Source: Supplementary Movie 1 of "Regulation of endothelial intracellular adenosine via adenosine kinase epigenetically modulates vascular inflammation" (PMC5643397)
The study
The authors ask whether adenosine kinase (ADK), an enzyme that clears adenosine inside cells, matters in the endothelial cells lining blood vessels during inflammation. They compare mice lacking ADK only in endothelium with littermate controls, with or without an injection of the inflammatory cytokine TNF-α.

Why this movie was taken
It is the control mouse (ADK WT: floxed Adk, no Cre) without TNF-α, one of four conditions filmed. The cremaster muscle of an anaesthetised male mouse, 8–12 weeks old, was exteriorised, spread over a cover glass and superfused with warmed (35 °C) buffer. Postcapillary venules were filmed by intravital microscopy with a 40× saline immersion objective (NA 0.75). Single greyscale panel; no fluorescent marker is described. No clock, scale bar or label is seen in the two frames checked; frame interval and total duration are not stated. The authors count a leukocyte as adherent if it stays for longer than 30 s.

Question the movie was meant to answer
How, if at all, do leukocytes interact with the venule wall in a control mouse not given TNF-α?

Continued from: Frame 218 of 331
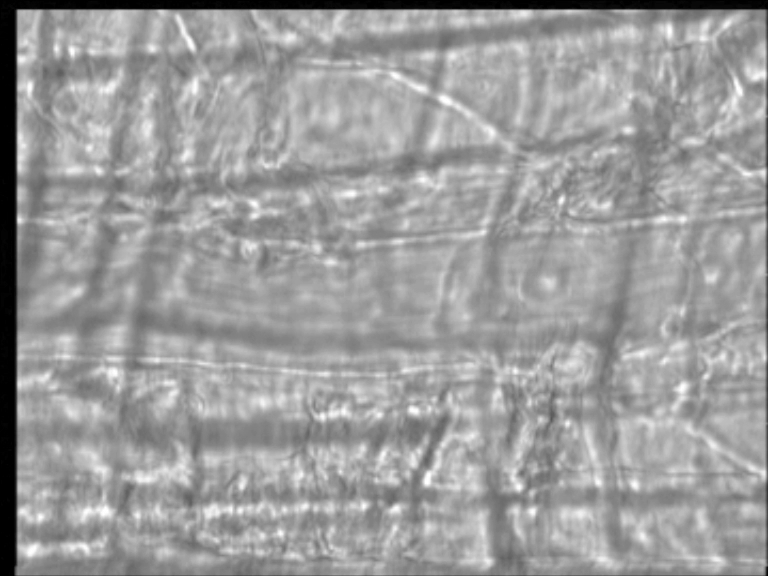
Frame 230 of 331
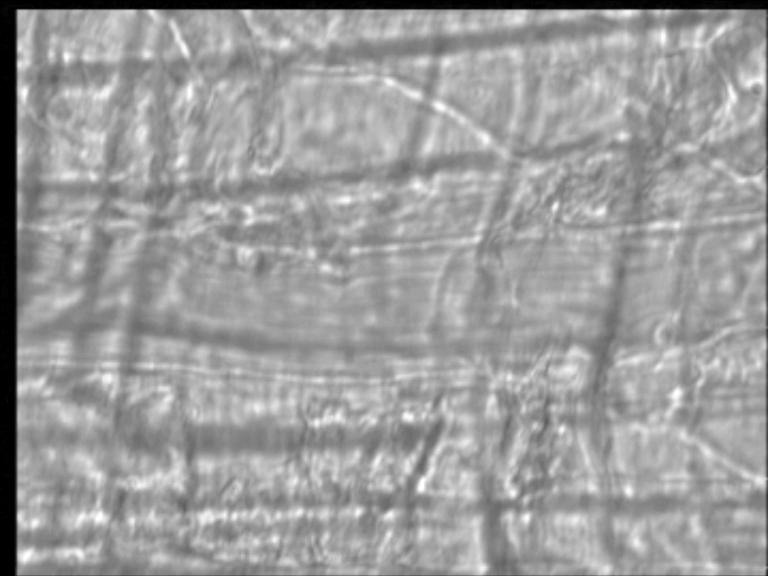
The endothelium lets the ringed leukocyte in mid-lumen roll on toward the end with the large fixed body, and loosens its hold as it goes. The cell covers about two of its own widths, in small steps at first and then in steps nearly twice as long, while the walls barely move. Both of the earlier pair also moved faster near this place, so the quickening probably belongs to this stretch of wall, where bonds may be fewer or shear higher. It reaches an overlying shadow just as the muscle shifts, which blurs it at the end.

A second, fainter cell shows upstream of it near the upper wall and moves at about a sixth of a width per frame, faster than most rolling cells here. The leading two cells from the earlier pair reach the downstream edge. At the upstream end two slow cells advance by only a fraction of a width, and the body inside the irregular upper wall moves hardly at all. The small ring near the lower margin travels with the tissue. Calibre and streaming hold, and the rolling cells have not added to any accumulation.

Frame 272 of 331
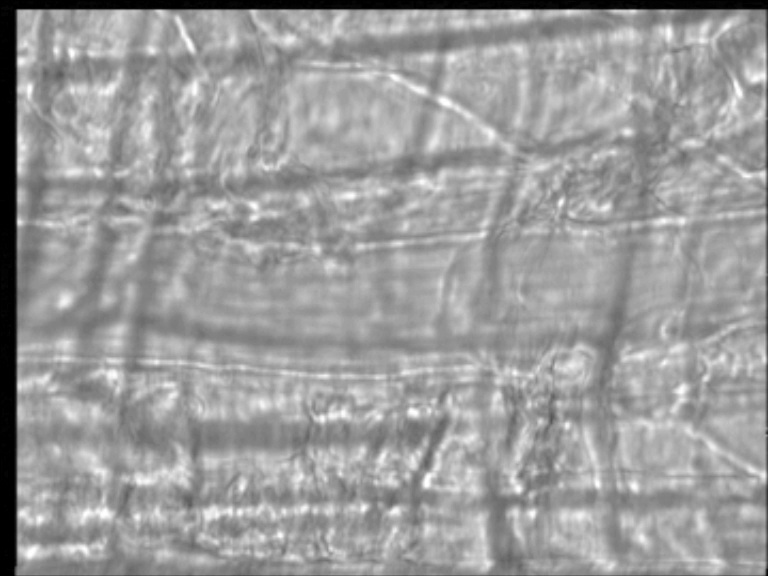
The endothelium rolls the ringed leukocyte out of view at the downstream end. The cell was only crossing the overlying shadow: it emerges beyond it just inside the upper wall, covers about three and a half of its own widths in fairly even steps, and leaves near the end of the interval. A cell ahead of it, the last of the earlier pair, leaves about midway, and a fainter, faster one behind advances about four widths before it is lost at the shadow. Their shared direction, with the walls almost still, strengthens the case for selectin-mediated rolling without lasting arrest.

Upstream, new cells replace them. Two advance by about one to two widths, and a further bright one enters and creeps behind, all slower than the cells downstream. The larger body under the irregular upper wall has almost stopped. The small ring near the lower margin keeps its place, as do the curved lines in mid-lumen, which are fixed features. Calibre holds, and no row of adherent cells forms.

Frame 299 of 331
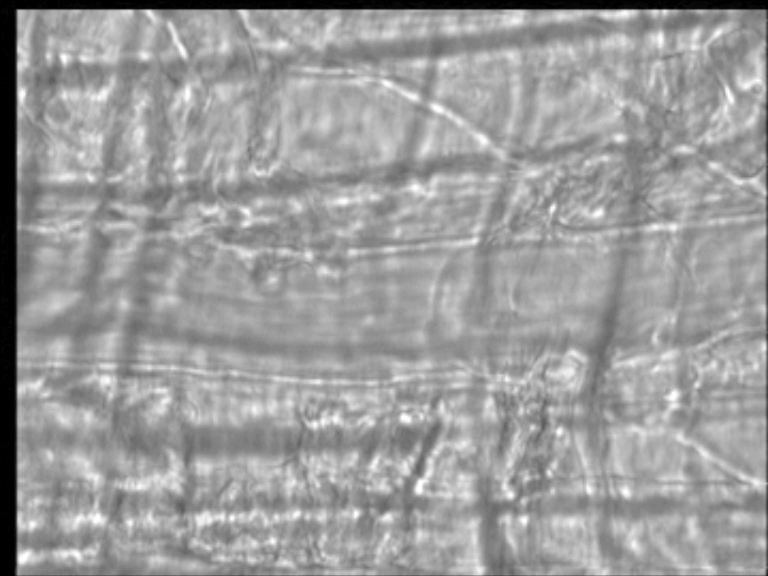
The endothelium again loosens its hold on a leukocyte at the upstream end, and the cell skips forward under the irregular upper wall. It covers about five of its own widths, most of them at a quarter of a width per frame, and by the end projects into the lumen as a ringed body with a bright centre, slowing again. The small bright body seen just inside the wall in mid-interval is the same cell on its way. Two earlier cells skipped over this same stretch, so the place itself probably matters, through sparse selectin or locally higher shear. The late whole-muscle drift runs the other way and cannot explain the advance.

The two slower cells upstream move by about three quarters and one width, and their outlines blur into faint patches, so the bright spot there has crept and defocused rather than been released. The larger body under the irregular wall keeps nearly its place while the skipping cell passes. Downstream, no rolling cell is now in view. The small ring and the mid-lumen curved line again move with the tissue. Calibre holds, and no row of adherent cells gathers.

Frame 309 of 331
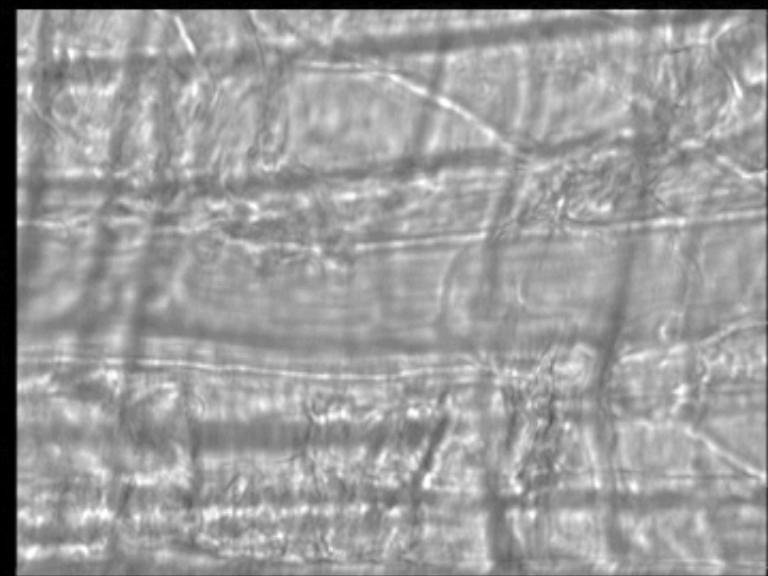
The ringed leukocyte that skipped past the irregular upper wall has settled back to ordinary rolling. Its outline changes from ring to compact bright body, and it advances about one cell width beyond the muscle's small drift, at about a tenth of a width per frame. Its path continues without a gap, so one cell is enough to explain both forms. The braking after the skip fits selectin bonds forming again, and it has not been arrested.

At the upstream end, the rounded pale and dark patches under the overlying shadows are two slow leukocytes, which move downstream by about half and four fifths of a width. The larger body under the irregular wall no longer moves measurably. The small ring near the lower margin and the curved lines move with the tissue. Calibre holds, and no row of adherent cells forms.

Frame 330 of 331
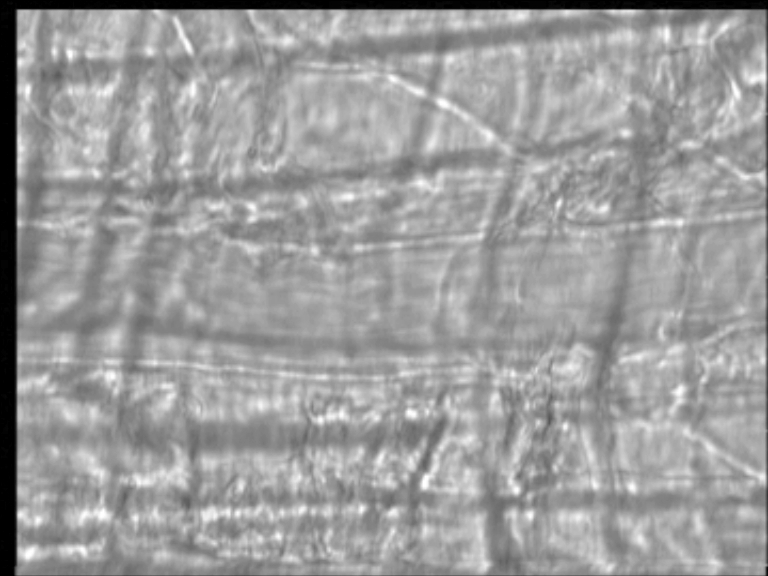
The venule ends the movie as it began: perfused, unchanged in calibre, and rolling leukocytes along its wall without building a row of adherent cells. The cell that skipped past the irregular upper wall leaves its texture behind and advances about two of its own widths over the lumen, still visible at the end on its way toward the long curved outline.

At the upstream end two slow cells move downstream by about one to one and a half widths, a little faster than before, among fixed pale patches that make them hard to see, and another enters behind them. The larger body under the irregular wall is now nearly still; it could be a leukocyte close to arrest.

Across the movie, this endothelium, with ADK and without added TNF-α, supports steady leukocyte rolling, probably on P-selectin brought to the surface by surgery. With no time scale shown, none of the cells can be counted as adherent beyond 30 s, and ADK's role needs the other three conditions.

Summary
In postcapillary venules, selectins slow passing leukocytes into rolling, and integrin activation can then arrest them. This untreated control venule, which keeps endothelial ADK, stayed perfused at constant calibre (about five leukocyte widths) and supported rolling from the first frames to the last, with no row of adherent cells. At least ten cells moved, all downstream toward the large fixed body at the lower wall. Two began inside the upper wall and rolled side by side across the field (frames 1–250); one followed the lower wall (1 to about 200); a faint ring followed the stream's lower margin (about 57–98); another crossed the long curved line (40–273); a fast cell braked to a roll downstream (112–146); a faint, faster one passed at 226–247; and three slow cells entered upstream and were still in view at frame 330, with another entering behind. Most full runs averaged about a tenth of a cell width per frame. One body under the irregular upper wall crept only about two widths in the whole movie. Surgical exposure mobilises P-selectin and causes rolling in this preparation (PMC4396399), which probably explains these contacts; no molecule was labelled.

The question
The movie answers this well for rolling: leukocytes roll steadily on this unstimulated wall, several at a time, and move on without accumulating. Frames 170–198 and 230–272 show it best, because cells advance while tissue is nearly still. Firm adhesion cannot be counted. No clock is shown, but every sixth frame repeats the one before, as when 25 frame/s video is saved at 30, and the muscle jerks about every 33 frames, as breathing near once a second would make it. If so, the clip lasts about 11 s, too short for the 30 s criterion. Taking a leukocyte as about 7 µm, rolling would then be roughly 20 µm/s, near the 33 µm/s reported for surgery-induced rolling in mice (PMC3102115). In the companion TNF-α movie of a control mouse, rolling cells are mostly slower, as expected if E-selectin is added. Free-flowing cells may be missed, and ADK's role needs all four conditions.

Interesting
1. Cells skipped at particular places. Three in succession crept upstream, then crossed the stretch under the irregular upper wall at up to a quarter of a cell width per frame, and slowed again; three also quickened near the overlying shadow beside the large fixed body. Patchy selectin or local shear could explain this. I am confident of the motion, not the cause. P-selectin staining of the same venule with velocity mapping would test it.

2. The body under the irregular wall crept, slowing to almost nothing late, while others rolled past. It is probably a leukocyte close to arrest; I am moderately confident. A longer film with labelled Ly6G and integrin blockade would decide.

3. A small ring near the lower margin, downstream of the large body, keeps its place throughout. It could be an adherent leukocyte or a wall structure; I favour a structure, with low confidence. A CD45 label and a focal series would decide.

